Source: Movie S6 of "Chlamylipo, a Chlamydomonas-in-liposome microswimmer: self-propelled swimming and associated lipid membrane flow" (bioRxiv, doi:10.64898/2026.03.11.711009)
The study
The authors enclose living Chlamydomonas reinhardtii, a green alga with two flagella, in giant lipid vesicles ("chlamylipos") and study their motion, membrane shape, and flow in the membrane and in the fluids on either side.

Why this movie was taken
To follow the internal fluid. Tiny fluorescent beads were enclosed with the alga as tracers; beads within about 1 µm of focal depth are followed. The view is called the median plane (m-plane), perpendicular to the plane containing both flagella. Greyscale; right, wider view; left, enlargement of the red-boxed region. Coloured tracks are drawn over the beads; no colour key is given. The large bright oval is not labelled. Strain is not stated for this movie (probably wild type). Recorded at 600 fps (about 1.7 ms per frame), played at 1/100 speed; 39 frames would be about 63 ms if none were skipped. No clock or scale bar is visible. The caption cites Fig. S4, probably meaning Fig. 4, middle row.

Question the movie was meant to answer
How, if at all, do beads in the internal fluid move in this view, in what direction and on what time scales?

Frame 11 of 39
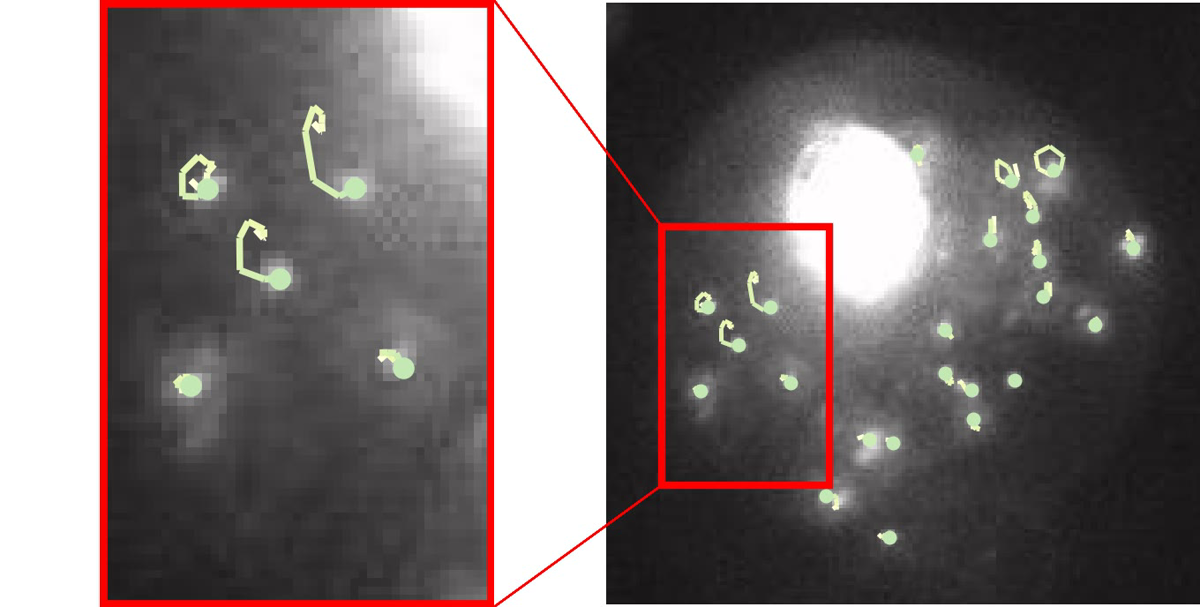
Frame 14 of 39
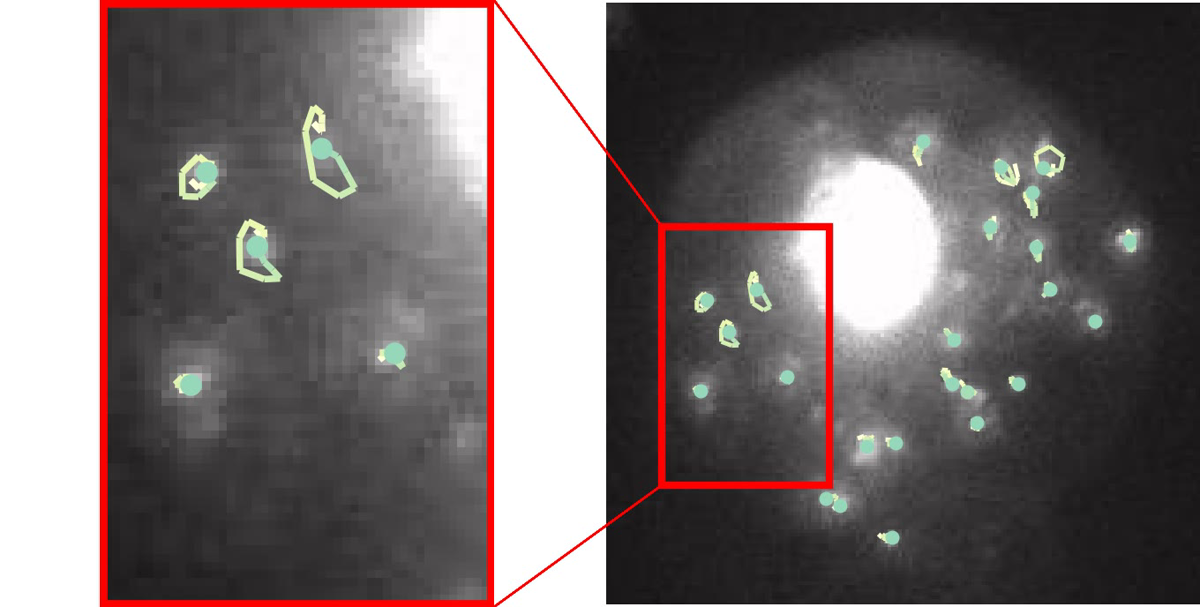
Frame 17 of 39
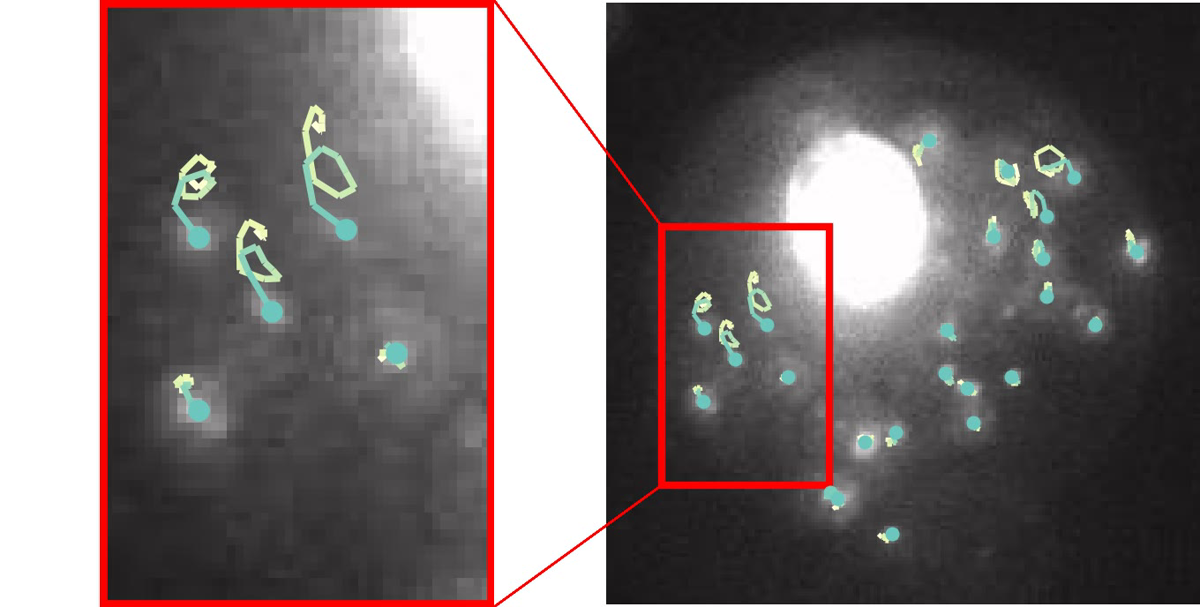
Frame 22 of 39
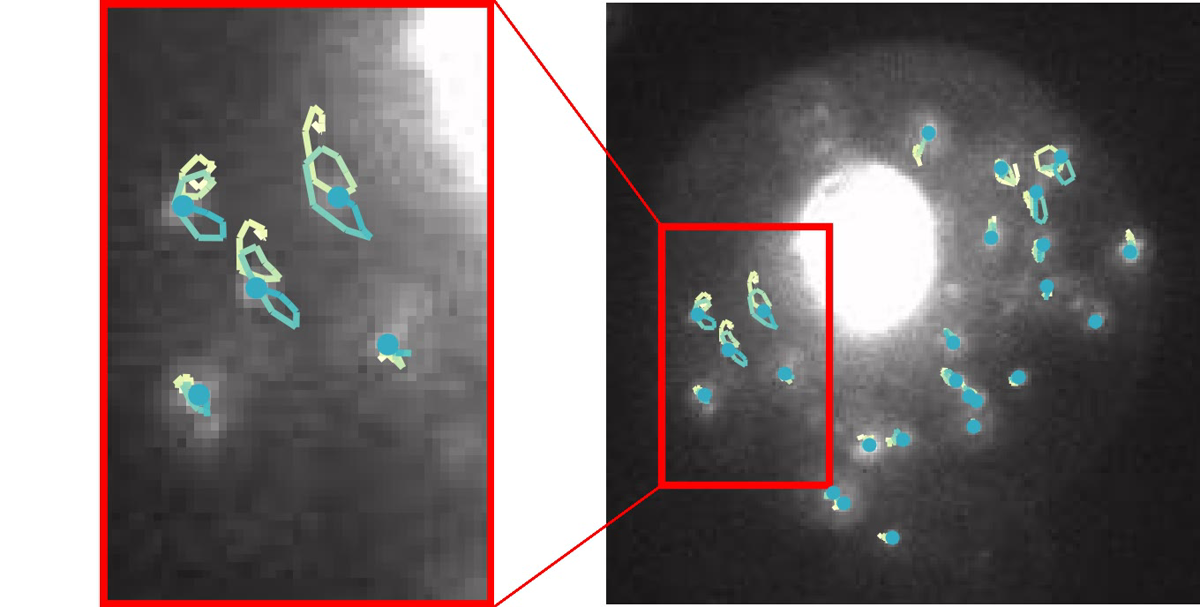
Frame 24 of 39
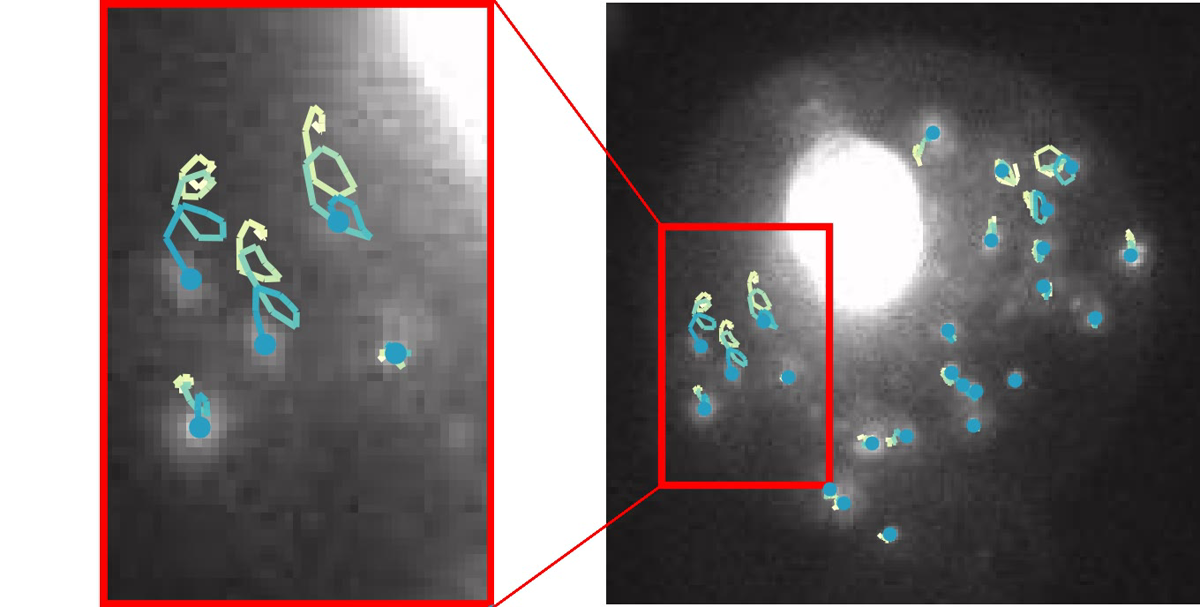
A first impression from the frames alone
A dimmer patch on the cell moves from its shoulder to its apex, possibly direct evidence that the body rolls during the clip. Frames: a grey, mottled notch lies on the boxed-flank shoulder of the saturated cell (hinted at in frames 7-8, clear in 11-12 and 14-21). It looks ring-like in frame 22, lies near the apex by frames 24-27, and leaves only an arc there at frame 34. It shifts relative to the body, over more than one beat, so back-and-forth swimming does not explain it. Established: the cup-shaped chloroplast is thinner or absent near the flagellar end, and swimming Chlamydomonas spins about its long axis. Inference: the patch may be a chlorophyll-poor region carried round by the spin. That would also support the advancing end being the front and give a cause for the changing bead drift. The alternatives are a defocused bead crossing the cell edge or a change of focus.

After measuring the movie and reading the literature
A dark notch shows the trapped alga turning
In one alga sealed in a lipid vesicle, a dim gap in the glowing body crosses the front end about every 0.3 seconds, most likely because the cell is turning and carries a hole in its chloroplast round with it.

What could not be tested comes first. Movies S6-S8 have no separate chlorophyll channel, the cell is saturated, and one second holds three passes of one cell. Roll and precession cannot be separated there, because the cell's swing has the same 3.2 Hz period.

In Movie S6 the alga appears as a white oval. The first reader saw a dimmer patch slide from its shoulder to its tip and guessed that the body rolls. The patch is there: clear on the boxed-flank shoulder by frames 10-22, at the apex by about frame 26. S6 and S7 are consecutive pieces of the one-second Movie S8. In cell-fixed angle the patch goes on to the far shoulder, about 95 degrees in 64 frames, while the body tilts in the image by about 11 degrees.

It comes back. The front-end pattern repeats every 186 frames (0.55 against a shuffled 0.33), in 9 of 9 analysis settings, and not in a ring outside the cell. All 3 crossings move the same way, but only 2 reach the far shoulder. The first pass matches the S6/S7 pass at only 0.38, no better than a mirrored template (0.41); the second matches at 0.70. Three further apex dimmings are unexplained.

A second cell supports the chloroplast reading. In Movie S12 the unsaturated red channel shows a cup with a notch. Its pattern repeats at 2.27 Hz and its dark side winds a net 4.65 turns in two seconds, in line with the 2.2 Hz rotation the authors state. Electron microscopy describes this chloroplast as a glove with a cleft and holes. A bead would add light, not remove it. That the S6 patch is the same kind of gap is inferred.

Bead drift in S8 cycles at 6.4 Hz on both flanks, about twice the patch rate, as the paper's idea of two flagellar passes per turn predicts. The timing is mixed: left-flank peaks fall within 8 frames of 3 of 3 crossings, right-flank peaks 12-34 frames away. I therefore keep the rate ratio and drop a general phase lock.

The paper reports rotation, precession and the twofold link, but not the patch or this cell's rate. Free cells roll at 1-2 Hz; whether confinement speeds rolling is untested. Overall this is a new case of a known kind: a natural rotation mark in 2 cells. Next: unsaturated chlorophyll and beads in separate channels, over many turns.

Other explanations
1. Precession tipping the anterior opening in and out of view, with little roll: cannot be excluded in S6-S8 (same 3.2 Hz swing). Against: one-way crossings; bead drift at twice the rate; net winding in the S12 cell. 0.07 alone, likely as contributor. 2. Defocused bead crossing the edge: adds light, while this is a deficit; a notch is also seen in a chlorophyll-only channel. 0.03. 3. Focus change or beat-linked pitching alone: explains flicker at beat rate, not a 95-degree one-way travel over about 8 beats or recurrence after 24 beats. 0.03. 4. Compression or outline-fitting artefact: present in separately encoded S8, unchanged over 9 settings. 0.02. 5. Eyespot shading: would also recur once per turn; patch is large and near the apex; not testable here.

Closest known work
Nearest: PMC13333194 (opened by keyword passages), the published version of the source: same rotation, about 4 Hz flow and precession; no chloroplast mark in the passages read. PMC11698768 (opened by passages): glove-like C. reinhardtii chloroplast with cleft and holes; structure, not motion. PMC7617974 (opened by passages): free cells roll at 1-2 Hz; no vesicle. PMC7616094 (opened by passages): tabulates 1.67 +/- 0.35 Hz; no match for chloroplast or autofluorescence. PMC9683786 (opened by passages): cells in droplets; no roll rate in passages read. PMC8531007 (search abstract only): beads inside Tetrahymena to follow its rotation; same idea, other organism. Left as new: the chloroplast gap read as a rotation mark, in 2 cells, and a roll rate for the S6-S8 cell.

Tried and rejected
Phase lock of all beads to the patch: rejected, right flank is 12-34 frames off; the first version overstated this from the left flank alone. Equal strength of all three passes: rejected (0.70 and 0.38 against mirrored-template maximum 0.41). First S8 kymograph was spoiled by beads touching the cell, fixed by larger opening. RANSAC ellipse fit gave no output. Template matching placed S6 in S8 only roughly; centroid match fixed it. Without tilt correction recurrence weakens to r 0.28 at 178 frames. Left-to-apex lag correlation jumped to the next turn (-172 frames) and was not used. In S12 the unrestricted maximum was two turns, 266 frames, r 0.77; restricted to 40-198 frames it is 132.

